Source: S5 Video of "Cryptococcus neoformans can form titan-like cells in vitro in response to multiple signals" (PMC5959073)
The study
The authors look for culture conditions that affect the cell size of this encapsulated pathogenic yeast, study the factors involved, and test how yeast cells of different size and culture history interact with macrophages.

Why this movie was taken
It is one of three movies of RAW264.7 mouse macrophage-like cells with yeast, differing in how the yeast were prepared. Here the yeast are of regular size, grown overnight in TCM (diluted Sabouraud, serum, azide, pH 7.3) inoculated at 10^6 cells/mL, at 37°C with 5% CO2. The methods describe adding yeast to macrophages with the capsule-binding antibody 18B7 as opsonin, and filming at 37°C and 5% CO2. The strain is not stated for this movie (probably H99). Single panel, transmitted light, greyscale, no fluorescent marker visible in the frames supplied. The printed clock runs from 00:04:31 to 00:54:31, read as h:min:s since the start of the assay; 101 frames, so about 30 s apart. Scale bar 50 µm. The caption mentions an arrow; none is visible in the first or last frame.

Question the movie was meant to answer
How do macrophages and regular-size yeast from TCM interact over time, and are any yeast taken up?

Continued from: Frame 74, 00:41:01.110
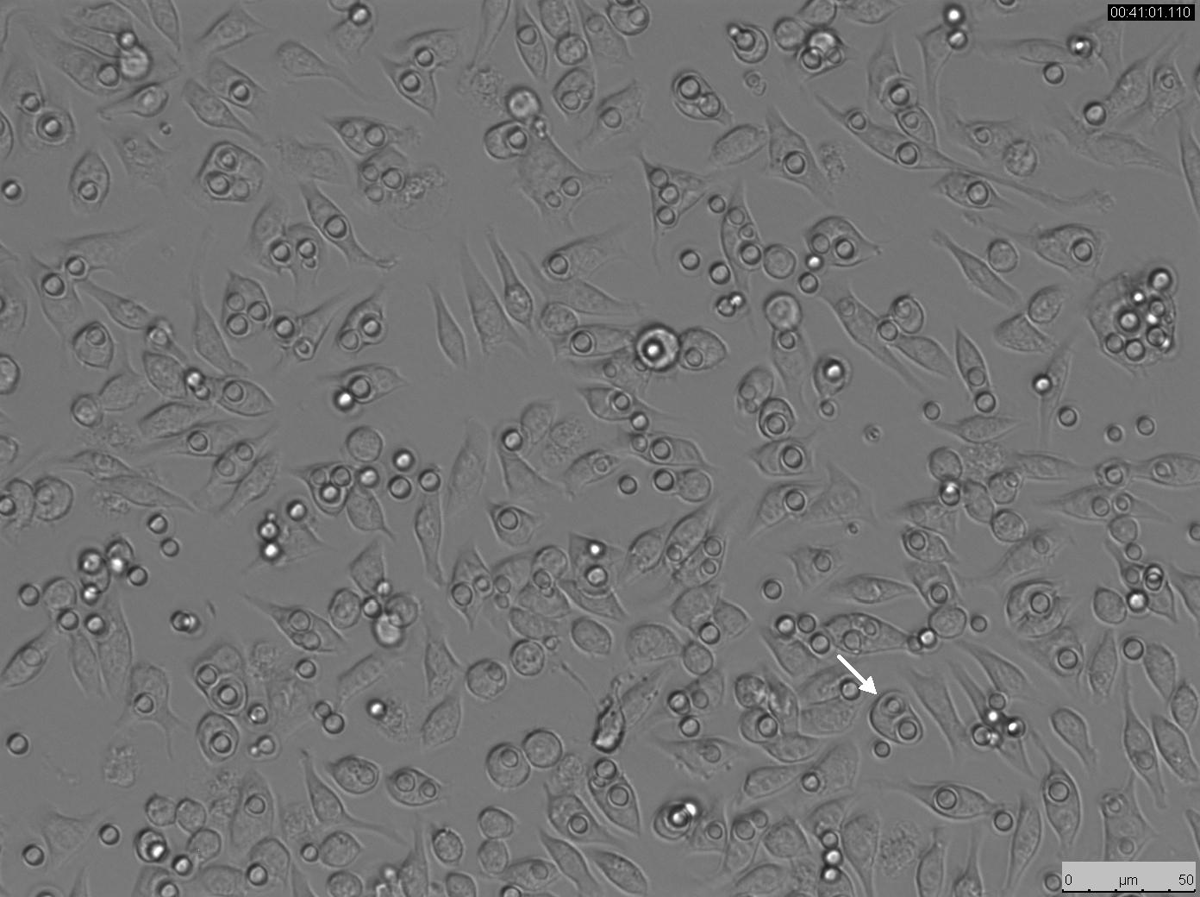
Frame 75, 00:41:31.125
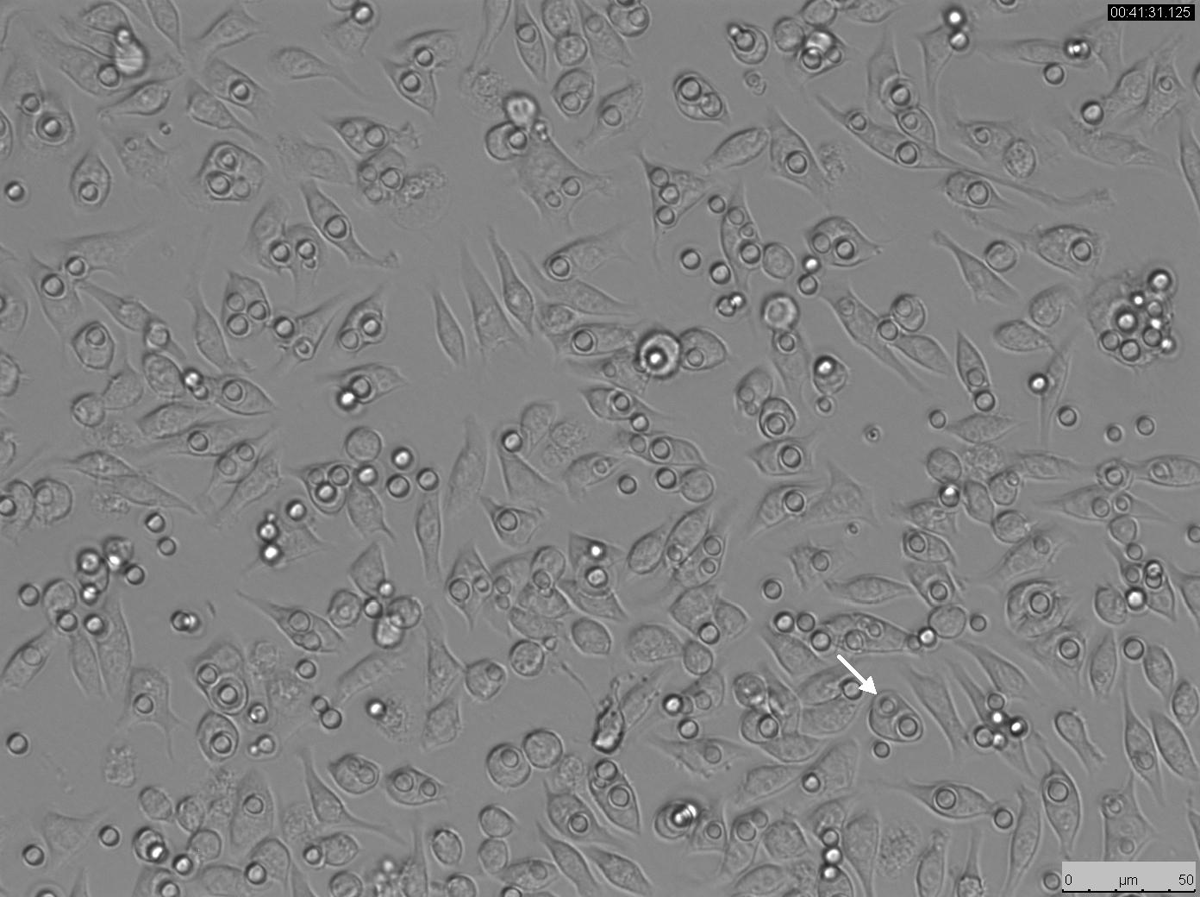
Over these 30 seconds the macrophages mainly hold and rearrange what they have already bound, and I see no new enclosure. The marked cell changes from an oval to a blunter, rounded triangle. Its upper yeast shifts about 2–3 µm sideways, while the two yeasts stay roughly 11–12 µm apart and well within the outline. Cargo that moves with the cell's remodelling but is not lost fits stable retention, though it does not prove a sealed phagosome.

In the spindle-shaped cell with a tail-tip yeast, the gap closes by only about 1 µm more, to roughly 9 µm, so that haul has slowed.

Just below it, a yeast beside another spindle's tip moves about 4 µm, mainly along with that tip as the tip draws back, while nearby free yeasts stay still. Attachment and pulling are likelier than flow, though one step cannot exclude drift.

On the small macrophage with the bright yeast, the yeast slides about 4 µm toward the edge as the cell spreads to the other side. This weakens my earlier suggestion of uptake; it is probably resting on top.

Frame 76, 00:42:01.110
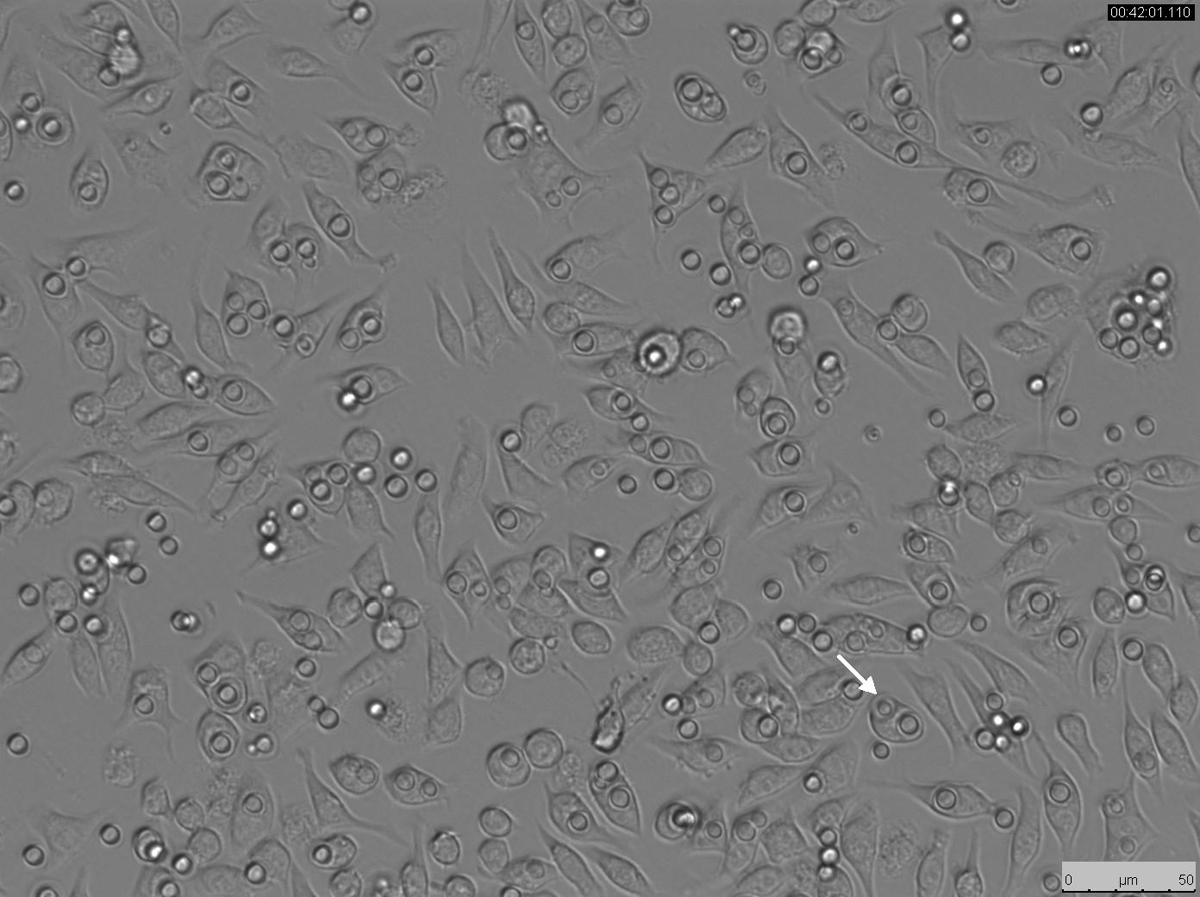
The macrophages keep the yeasts they hold, and I see no new enclosure. The marked cell retains both yeasts about 11 µm apart within its outline, while the spindle-shaped cell's tail-tip yeast is stalled, with a gap of about 9 µm. The yeast beside the neighbouring spindle's tip also stops, so its earlier move came as brief steps, not as a sustained haul.

The clearest yeast movement is at the right end of the elongated, vacuolated macrophage up and left of the marked cell. A bright yeast shifts about 4 µm toward the cell and partly overlaps a ring at its tip. Receptor-driven traction is possible, but the yeast still lies above focus and could simply have rolled onto the tip.

On the small macrophage with the bright yeast, the yeast moves another 2–3 µm to the upper rim while the cell lengthens beneath it, further favouring resting on top. Just above, a bright rounded body, perhaps a loosely attached macrophage, drifts about 6 µm until it partly overlaps a yeast on another cell; overlap is not uptake.

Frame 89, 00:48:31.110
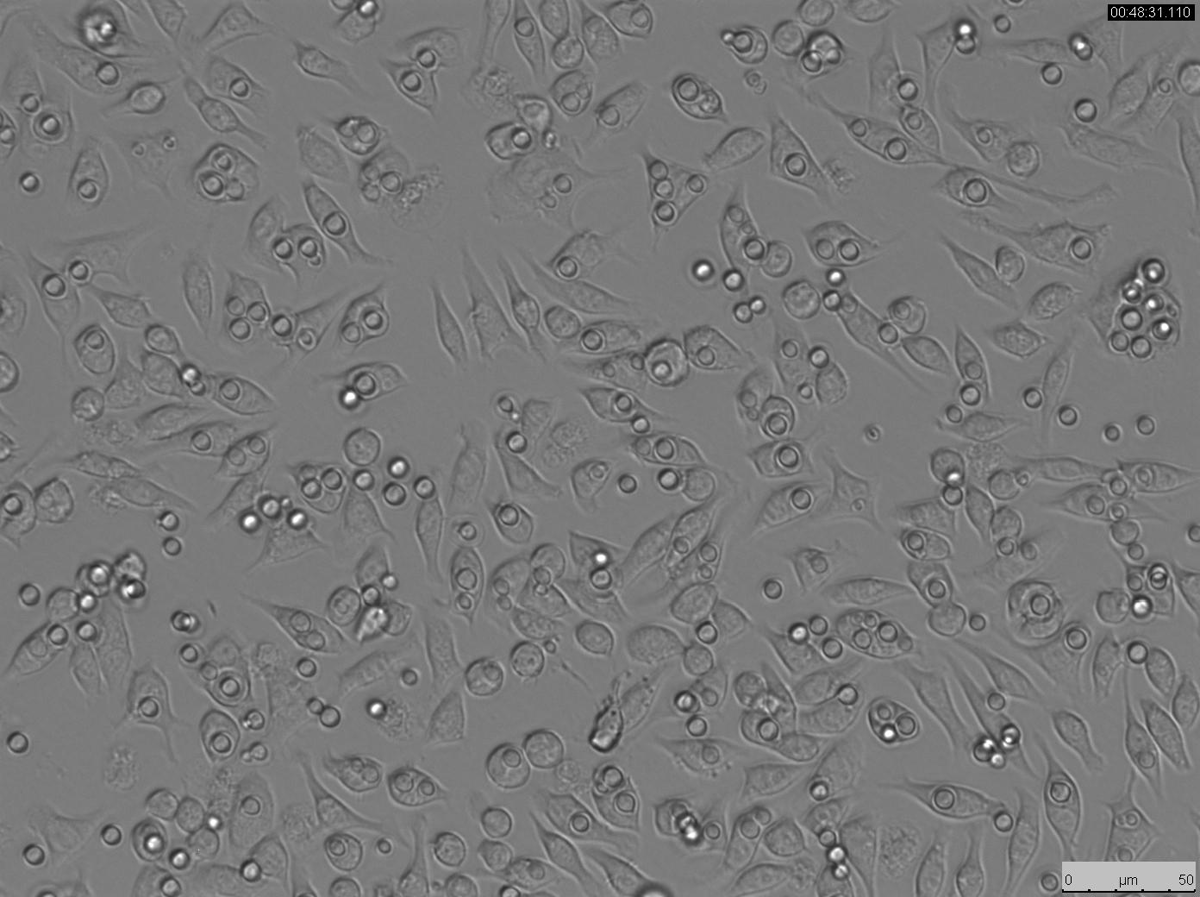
Both marked macrophages take on another yeast, so earlier meals did not exhaust their capacity. The first marked cell, already carrying three, reaches the yeast that had settled off its right-hand corner. Contact is clear by about 43.5 minutes, and over the next two to three minutes the cell's edge extends around it. The yeast moves about 10 µm inward and ends as a fourth ring within the outline, which makes uptake likely.

The later marked cell pulls in a third. This yeast waits just off the lower edge from 35.5 to about 46 minutes, then moves about 8 µm to overlap the cell in the last two minutes, as the cell becomes rounder. A long wait followed by a faster pull fits Fcγ receptor binding followed by actin-driven wrapping and contraction. The newcomer remains brighter than the other two, so it may sit higher, in an unfinished cup or on top.

The elongated, vacuolated macrophage has shortened into a compact oval. The bright yeast from its right end has moved inside the outline and lost much of its brightness. That favours traction and probable uptake over my earlier alternative of simple rolling. The yeasts beside its left end remain outside.

By contrast, the bright yeast on the small macrophage stays at the rim, still unenclosed. Capture is therefore uneven even after long contact.

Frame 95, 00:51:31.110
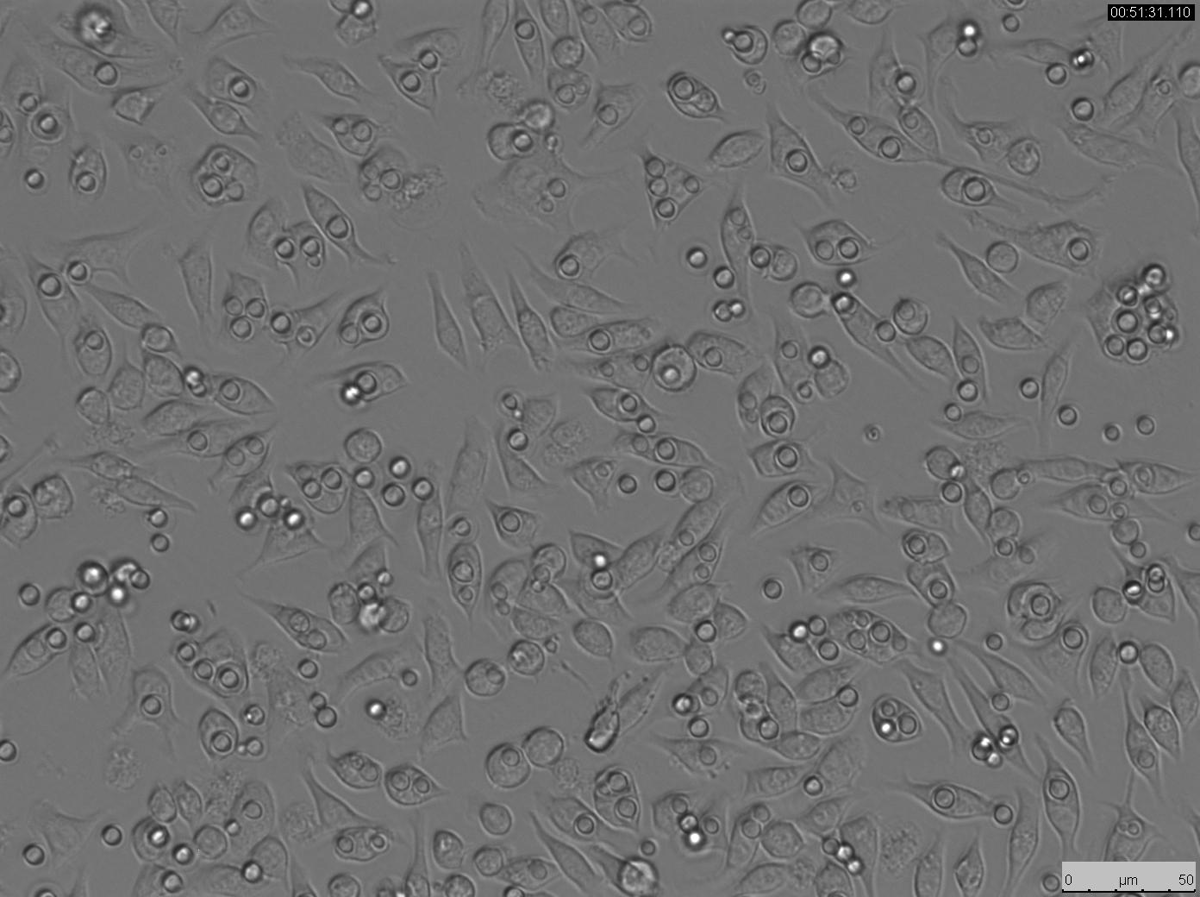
Macrophages mostly retain their yeast over these three minutes, while a few reshape around more. The later marked cell stays compact and keeps all three yeasts. The last remains brighter than the others, so its capture may still be an unfinished cup or a yeast resting on top. The first marked cell holds its four in place. In the lower left, a macrophage lengthens until its outline appears to reach a yeast that had sat just beyond its upper end, while that yeast barely moves. This suggests actin-driven spreading toward prey, though overlap cannot prove uptake.

Above the middle of the field, contact looks reversible. A yeast at the edge of a spindle-shaped macrophage ends up between it and a round neighbour as the spindle narrows. It was probably only bound or overlapping, not sealed inside. A free yeast near that spindle dims and brightens again as it bobs through focus, so it is not yet held.

Prey still arrives: a bright yeast appears just right of the vacuolated oval cell. Supply has therefore not run out, and binding and engulfment now probably limit capture at least as much.

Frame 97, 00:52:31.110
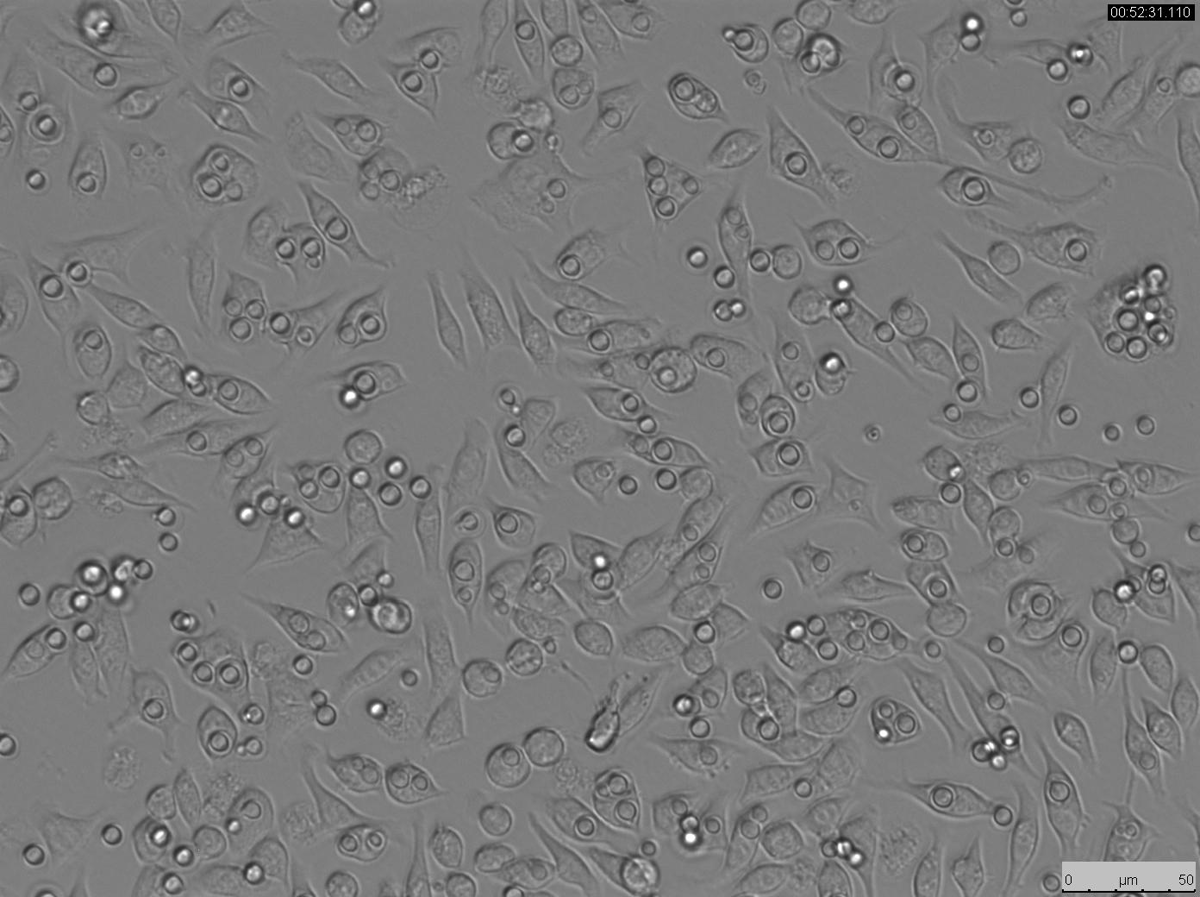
The later marked cell keeps all three yeasts within its compact outline, but its newest is no more secure than before. That yeast stays much brighter than its companions and shifts a few micrometres under the cell's lower edge, so it still lies above them, in an unfinished cup or on top. The first marked cell's four yeasts stay in place at the cell's level, the steadier picture expected of enclosed cargo.

Above and left of the later marked cell, a small round macrophage narrows beneath a bright yeast at its upper edge, and the yeast moves about 5 µm inward. Traction through antibody-bound capsule could do this, but rolling onto the cell remains possible because the yeast is still bright.

Near the vacuolated oval cell, the latest arrival sinks into focus with little sideways movement and no visible capture. Toward the left edge, two free yeasts shift about 3 µm together in open space, as expected for fluid drift. A bright rounded body at lower left, perhaps a loose macrophage, slides about 7 µm over a round neighbour; that overlap is not uptake.

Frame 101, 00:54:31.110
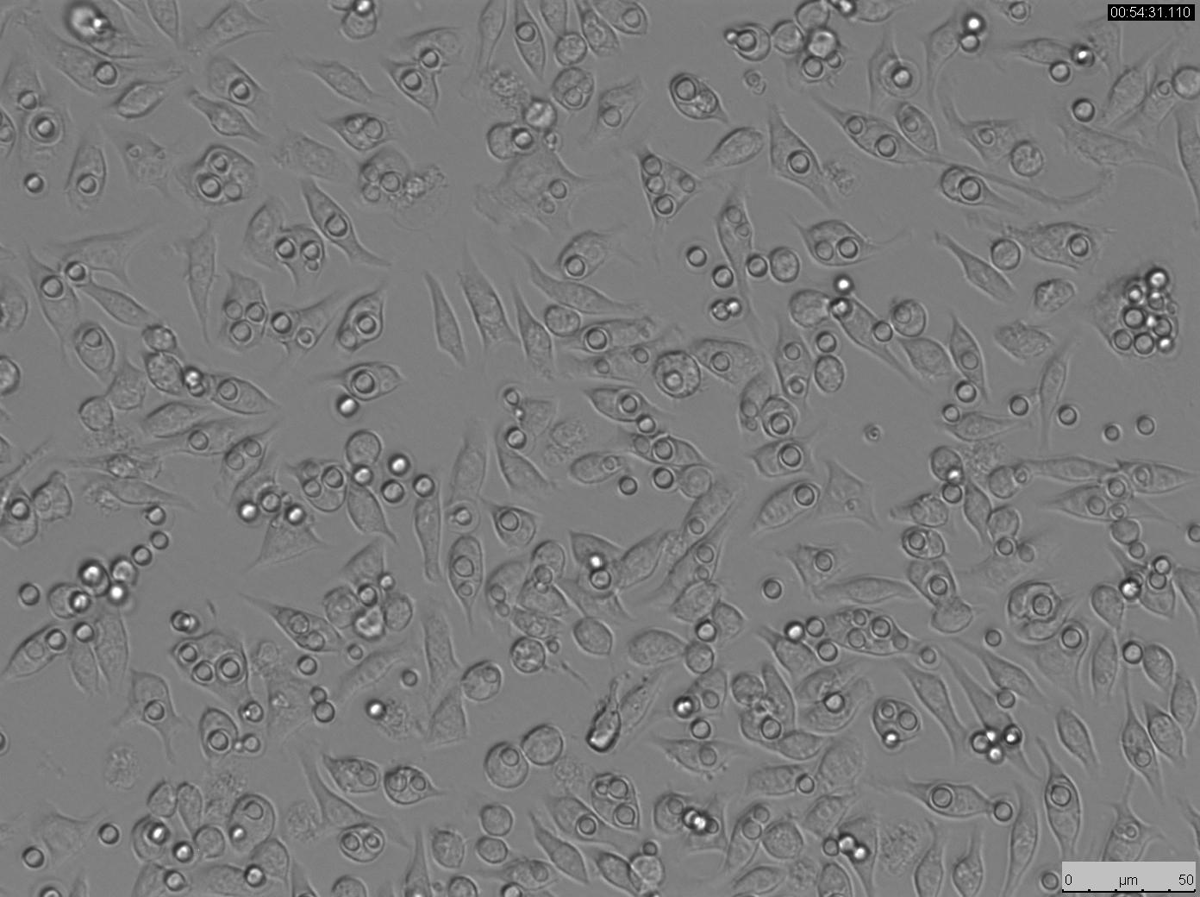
Some macrophages are still enclosing yeast at the end of the movie. Up and left of the later marked cell, a yeast at the upper edge of a macrophage moves about 4–5 µm inward, mostly in the last minute and a half, while a bright fold appears beside it and a broad outline comes to surround it. Actin-driven membrane advance around antibody-bound capsule is likely, though overlap with a neighbouring cell remains possible.

On the small round macrophage, the bright yeast instead slides off the top, sinks into focus and rests just outside the rim. This corrects my earlier suggestion of traction: it was resting on top, without a firm grip. The loose rounded body at lower left likewise slips away from its round neighbour.

The later marked cell keeps two yeasts well inside, but the third, still bright, shifts about 4 µm to bulge at the lower rim, so it is attached but probably not fully enclosed. The first marked cell ends with four yeasts within its outline. After 50 minutes, regular-size yeast are often captured and retained, while others remain free or merely touching, so contact alone does not ensure uptake.

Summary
RAW264.7 macrophages adhere, probe with actin-driven protrusions and engulf particles they can bind. *Cryptococcus* cannot crawl, so yeast reach the macrophages by settling, and their supply continued to about 51 min. Antibody 18B7 on the capsule probably lets Fcγ receptors grip it. Many yeasts already overlapped macrophages at 4.5 min. The first marked macrophage drew in a second yeast between about 12 and 17.5 min. It spread a thin outline around a third at its tail tip by 20.5 min, hauled that yeast about 20 µm at roughly 2 µm/min until 29.5 min, took a fourth at about 43–46 min, and holds all four within its outline at the end. The later marked macrophage gained its first yeast between 27 and 31 min and its second between 36.5 and 38.5 min. A third overlapped it by 48.5 min but stayed bright and movable. Capture often meant minutes of contact or close waiting, then a pull while the macrophage shortened and rounded, as expected for actomyosin contraction. Some macrophages divided meanwhile. I saw no clear expulsion of enclosed yeast and no obvious lysis of a loaded macrophage, although some surface contacts were lost.

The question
Yes: macrophages bind, draw in and retain regular-size TCM yeast, and several end with two to four within one outline. The movie answers this clearly for capture and partly for internalisation. The best evidence is in the marked cells: 12 to 17.5 min, the wrapped third yeast at 18.5 to 29.5 min, 36.5 to 38.5 min, and the fourth yeast at 43 to 46 min. Uptake is uneven, with many macrophages empty and many yeasts free at 54.5 min. One focal plane cannot prove sealed phagosomes, some uptake may predate filming, and without an antibody-free control 18B7's role is inferred. This movie alone cannot show an effect of yeast size, and the companion movie of Sabouraud-grown yeast contains far more yeast, so the two cannot be compared directly.

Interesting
1. Macrophages often leave a touching or nearby yeast for 3–11 min, then pull it in within about two minutes. The tail-held third yeast differed: it was wrapped first, then hauled steadily for about ten minutes. Receptor engagement may need to reach a threshold, or membrane may have to pass a thick capsule. I am fairly sure of the timing, not the cause. Test: image actin and capsule while varying 18B7 dose, and inhibit actin or myosin II.

2. A dividing macrophage furrowed at about 16.5 min. Its lower daughter enclosed a yeast by about 29 min. The upper daughter's yeast slid around the rim until 39–40 min, then moved onto the cell, and by 54.5 min it lies within the outline, closer to focus. Uptake may pause around mitosis. Confidence is low, from one division. Test: score uptake with cell-cycle reporters and inside/outside staining.

3. At the right, yeast accumulate on one flat, granular cell, from a few at 4.5 min to a compact group of around ten by 54.5 min. It could be unusually phagocytic, or a dying, sticky cell gathering antibody-clumped yeast. The accumulation is clear, its cause is not. Test: viability dye, confocal imaging and Fab fragments.

